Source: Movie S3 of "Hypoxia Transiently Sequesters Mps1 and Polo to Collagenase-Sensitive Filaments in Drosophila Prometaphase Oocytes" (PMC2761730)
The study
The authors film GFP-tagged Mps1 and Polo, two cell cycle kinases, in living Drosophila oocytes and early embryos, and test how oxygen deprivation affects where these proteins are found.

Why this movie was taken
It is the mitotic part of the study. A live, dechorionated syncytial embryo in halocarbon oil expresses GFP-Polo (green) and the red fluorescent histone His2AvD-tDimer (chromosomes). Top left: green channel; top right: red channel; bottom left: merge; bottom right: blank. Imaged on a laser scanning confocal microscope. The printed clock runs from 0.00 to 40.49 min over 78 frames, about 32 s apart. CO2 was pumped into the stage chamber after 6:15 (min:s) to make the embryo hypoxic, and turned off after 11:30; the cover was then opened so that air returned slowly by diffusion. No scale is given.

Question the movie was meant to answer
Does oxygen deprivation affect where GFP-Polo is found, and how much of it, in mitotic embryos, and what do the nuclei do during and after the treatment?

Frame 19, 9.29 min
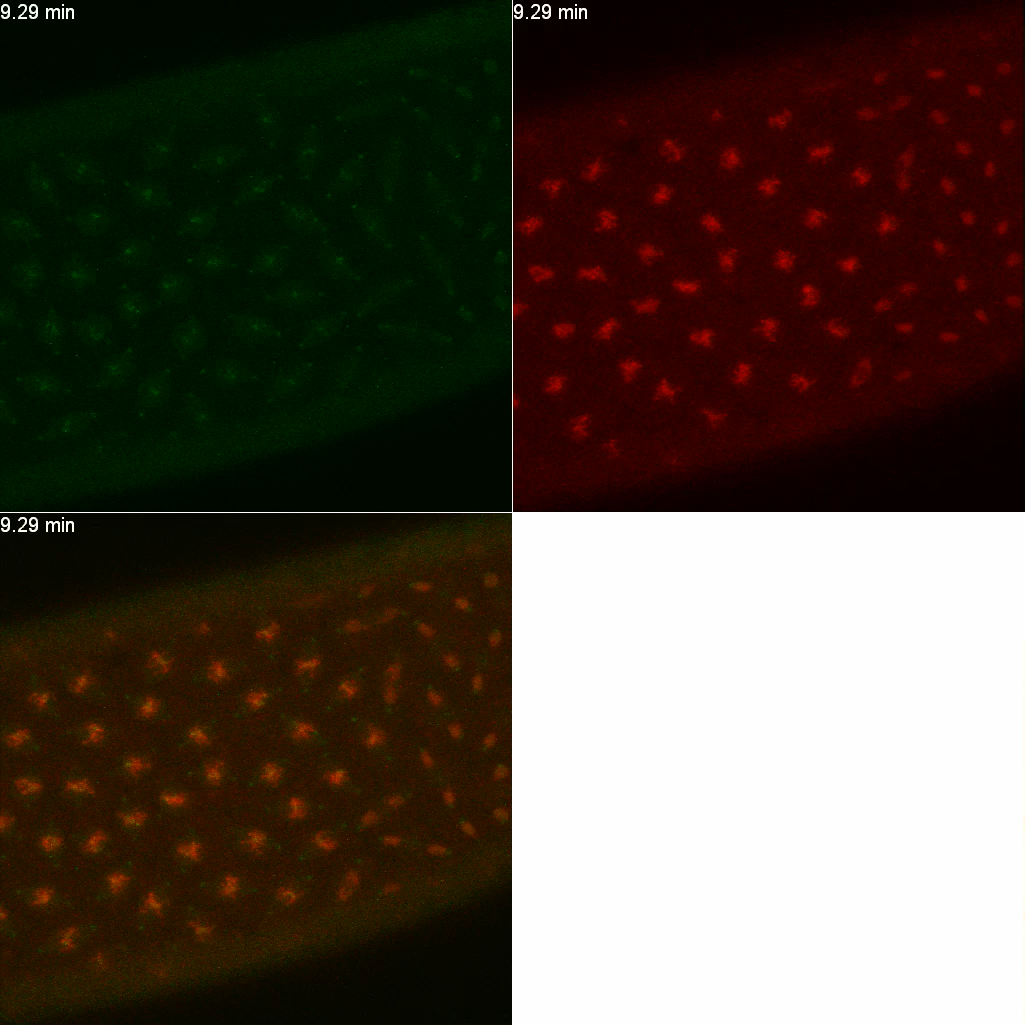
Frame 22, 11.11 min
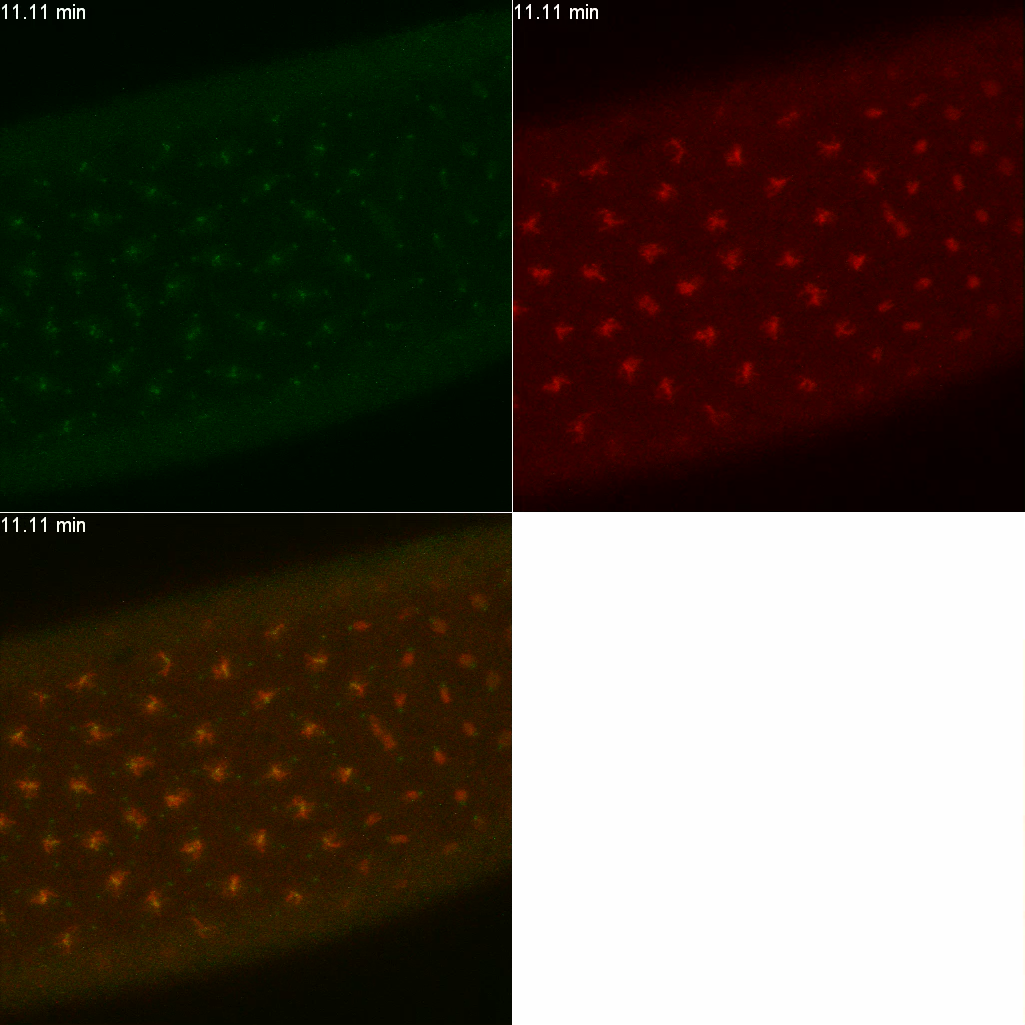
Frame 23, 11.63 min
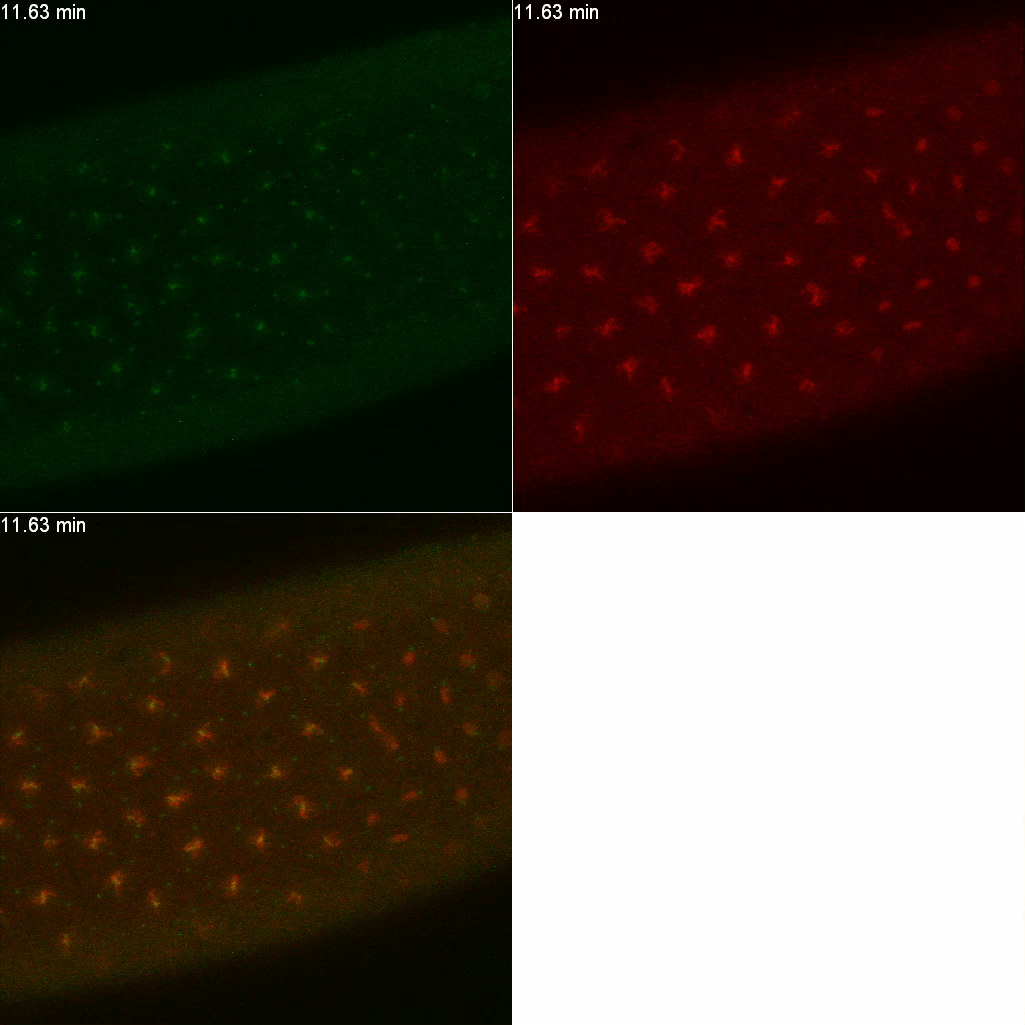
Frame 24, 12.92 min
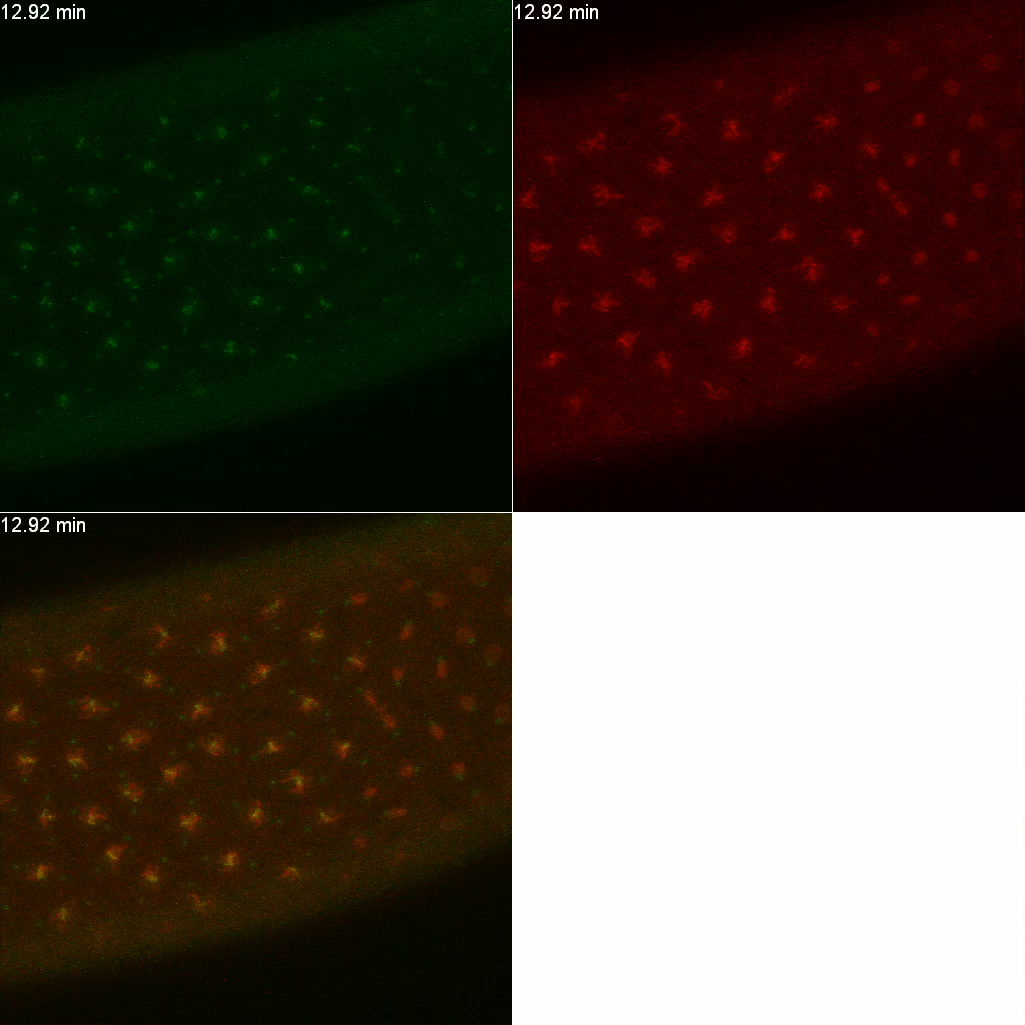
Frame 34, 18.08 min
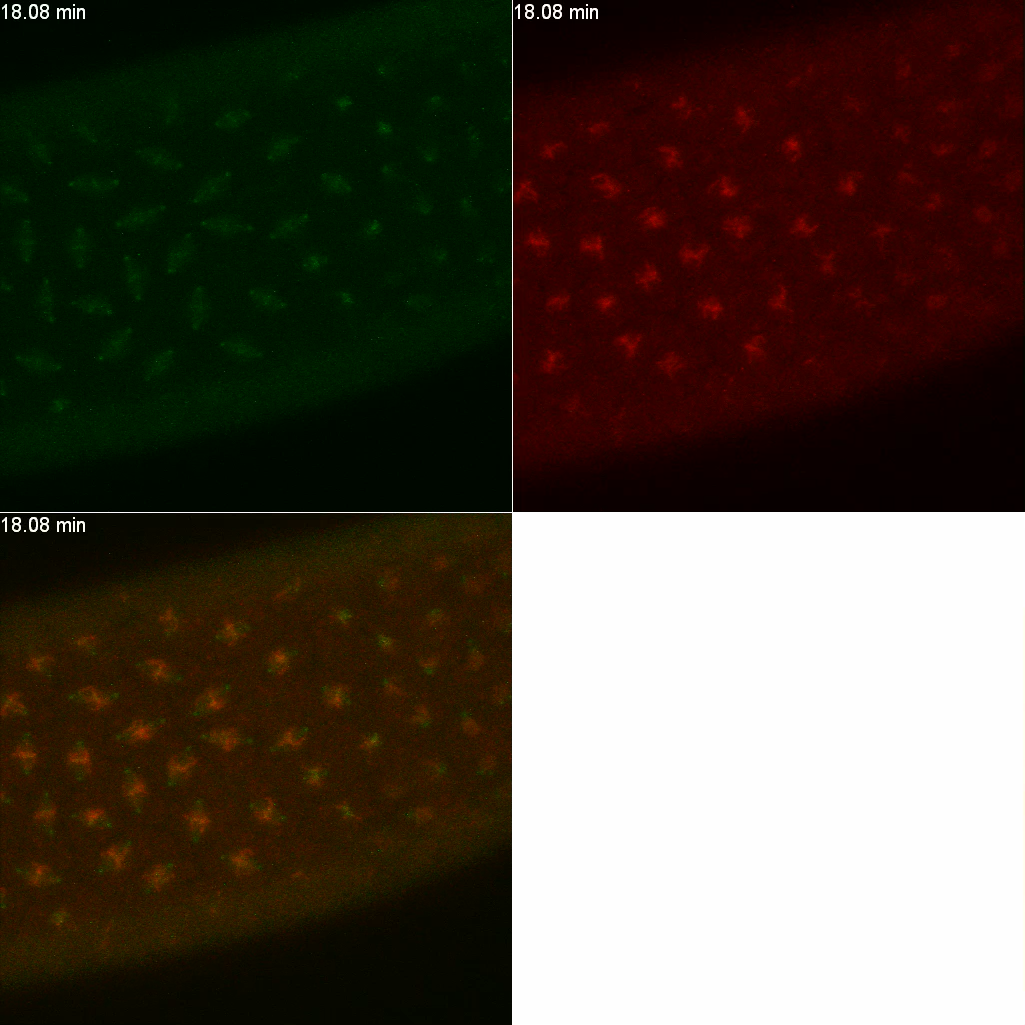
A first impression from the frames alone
Nuclei caught during mitotic exit seem to return toward mitosis without an interphase, and that band later becomes the defective zone. Seen: front daughters separate but stay small and condensed under CO2. From about 17 min some gain Polo over irregular chromatin, at least one with puncta on two sides. By 24 to 28 min the area holds scattered Polo puncta and faint chromatin, while undivided neighbours divide and form normal nuclei. Inference: Cdk1 activity remaining in, or diffusing from, the arrested nuclei may have re-imposed mitosis on daughters whose exit was incomplete and DNA unreplicated. Exit could be the stage most vulnerable to oxygen loss.

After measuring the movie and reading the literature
Nuclei at the mitosis front fail after hypoxia
When one fly embryo lost oxygen during a wave of mitosis, nuclei on both sides of the boundary between 'already divided' and 'still waiting' later faded from the image, but the movie does not show that the divided ones went back into mitosis without an interphase.

First, what is untested: a single optical plane in one embryo cannot show where faded nuclei go, whether they rebuilt an envelope or copied DNA, or what their kinase activity was. The other movies show oocytes, so there is no replicate.

When CO2 entered the chamber, a wave of anaphase was moving from right to left. It stalled. Left of it nuclei stayed in metaphase; right of it sisters had separated.

The first reader is right that daughters at this front behave oddly. I followed the six nearest. All six gain Polo 1.6- to 2.7-fold after CO2 is turned off. Two clearly, and one unclearly, later show Polo spots on opposite sides of faint chromatin. Their strip becomes the sparse zone.

That they return to mitosis without an interphase is not supported for the group. While Polo rises, four of six swell to 172-208 pixels, more than a control that dims the earlier image; normal interphase is 219-237. In five of six the Polo sits at a pole and not over chromatin, though a recovering metaphase also loses overlap, so this is weak evidence. Earlier-exited neighbours that plainly round up split their caps at about the same time. The exception matters: the two daughters caught in mid-anaphase, with a bridge, do not swell beyond the control. For that pair the first reader's idea stays open.

The finding also needs widening. Of the five undivided nuclei nearest the front, one divides cleanly, three do not, and one is ambiguous. All five release their Polo peak later (f36, 39, 42, 44, 45) than all 27 usable nuclei further left, 25 of which do so at f32-35. For two of them this may be fading rather than recovery. Summed histone signal falls in all six daughters and four of the five undivided nuclei, while the 27 left nuclei keep theirs. So exit is not the only vulnerable stage, and bleaching or a smooth oxygen gradient does not readily explain the strip.

The simplest account, inferred, is that nuclei at the boundary are damaged by energy loss, rebuild or segregate poorly, and drop from the plane, leaving centrosomes behind. Nuclear loss and free centrosomes are familiar in fly embryos.

The source paper reports only metaphase arrest, Polo gain and recovery; Figure 5 crops ordinary metaphases. Reversal from an anaphase-like state is known in cultured cells that keep cyclin B; worm embryos in anoxia do not stop in anaphase. What is left as new is the fate of both sides of a frozen front. Z-stacks with lamin, tubulin and a Cdk1 sensor, in several embryos, would test it.

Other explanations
1. Re-imposed mitosis (first reader). For: P1a,b stay compact and irregular with rising Polo; 2 of 6 daughters make bipolar Polo figures at f41-48, while large nuclei to the right are still round at f49-50 and reach metaphase at about f54-56; reversal from anaphase is known when cyclin B is kept. Against: 4 of 6 are decondensing while Polo rises; Polo is polar rather than kinetochore-like in 5 of 6; cap splitting matches rounded neighbours. No marker tests it. About 20%, mainly for the P1 pair.

2. Delayed ordinary cycle with nuclei below the plane. For: cap splitting on the neighbours' schedule; some right-side nuclei divide at about f58 (matching to P6a and P5b is extrapolated across an off-frame gap). Against: P1-P2 chromatin turns clumpy before it fades and no P1-P2 nucleus is seen again as normal by f60. About 15%.

3. Inflow of other nuclei or mistracking. P1b, P2a and P2b displacements agree to about 10 px or better from f36 to f52. Automatic tracks did fail. About 5%.

4. Oxygen gradient. 25 of 27 left nuclei recover within f32-35 over about 250 px, then the front row slips by up to 10 frames; a smooth gradient does not predict this, but a sharp local cause is not excluded. About 5%.

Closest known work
Nearest: PMC6706241 (opened, passages): fly S2 and human cells held at anaphase onset by blocking cyclin B degradation keep sisters condensed and often revert to a metaphase-like state. Same idea as the first reader's; differs in being drug or cyclin driven in cultured cells.
PMC1343549 (opened, passages): C. elegans blastomeres in anoxia stop in interphase, prophase and metaphase (0% anaphase, 0.39% telophase at 30 min); bridges and abnormal nuclei without SAN-1. It cites fly hypoxic arrest in interphase and metaphase (Foe and Alberts 1985, DiGregorio 2001, Douglas 2001; not opened).
PMC3154958 (opened, passages): reduced Polo or PP2A-Tws detaches centrosomes from fly embryo nuclei; damaged nuclei sink. Genetic, not hypoxic.
PMC2761730 (source, opened): arrest, Polo gain and recovery only.
PMC3813724 (abstract only): mitotic wavefronts, no hypoxia.
Left as new: the fate of nuclei on both sides of a wavefront frozen by hypoxia, in one embryo.

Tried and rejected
Went against my reading: P1a,b do not swell beyond the dimming control; P3b keeps correlation 0.47; correlation also falls in a recovering metaphase (U5), so it cannot by itself exclude mitosis; P3a's swelling is only about 2 SD. Corrected: my first table counted four front-row undivided nuclei and set U5 apart as 'ok' after seeing it recover; all five are now counted. The 'never' for U3 and f29 for U2 in a check were tracking or threshold failures.
Rejected: automatic tracks at the right edge after f34; centroid offsets of the normal reference, spoiled by false detections; 7 of 34 left tracks, too faint or duplicate. A smooth oxygen gradient was tested by recovery time against position and not favoured. Duplicates and drift checked. Searches found no paper tracking anaphase-front nuclei through hypoxia; older hypoxia papers are not openly reachable here.

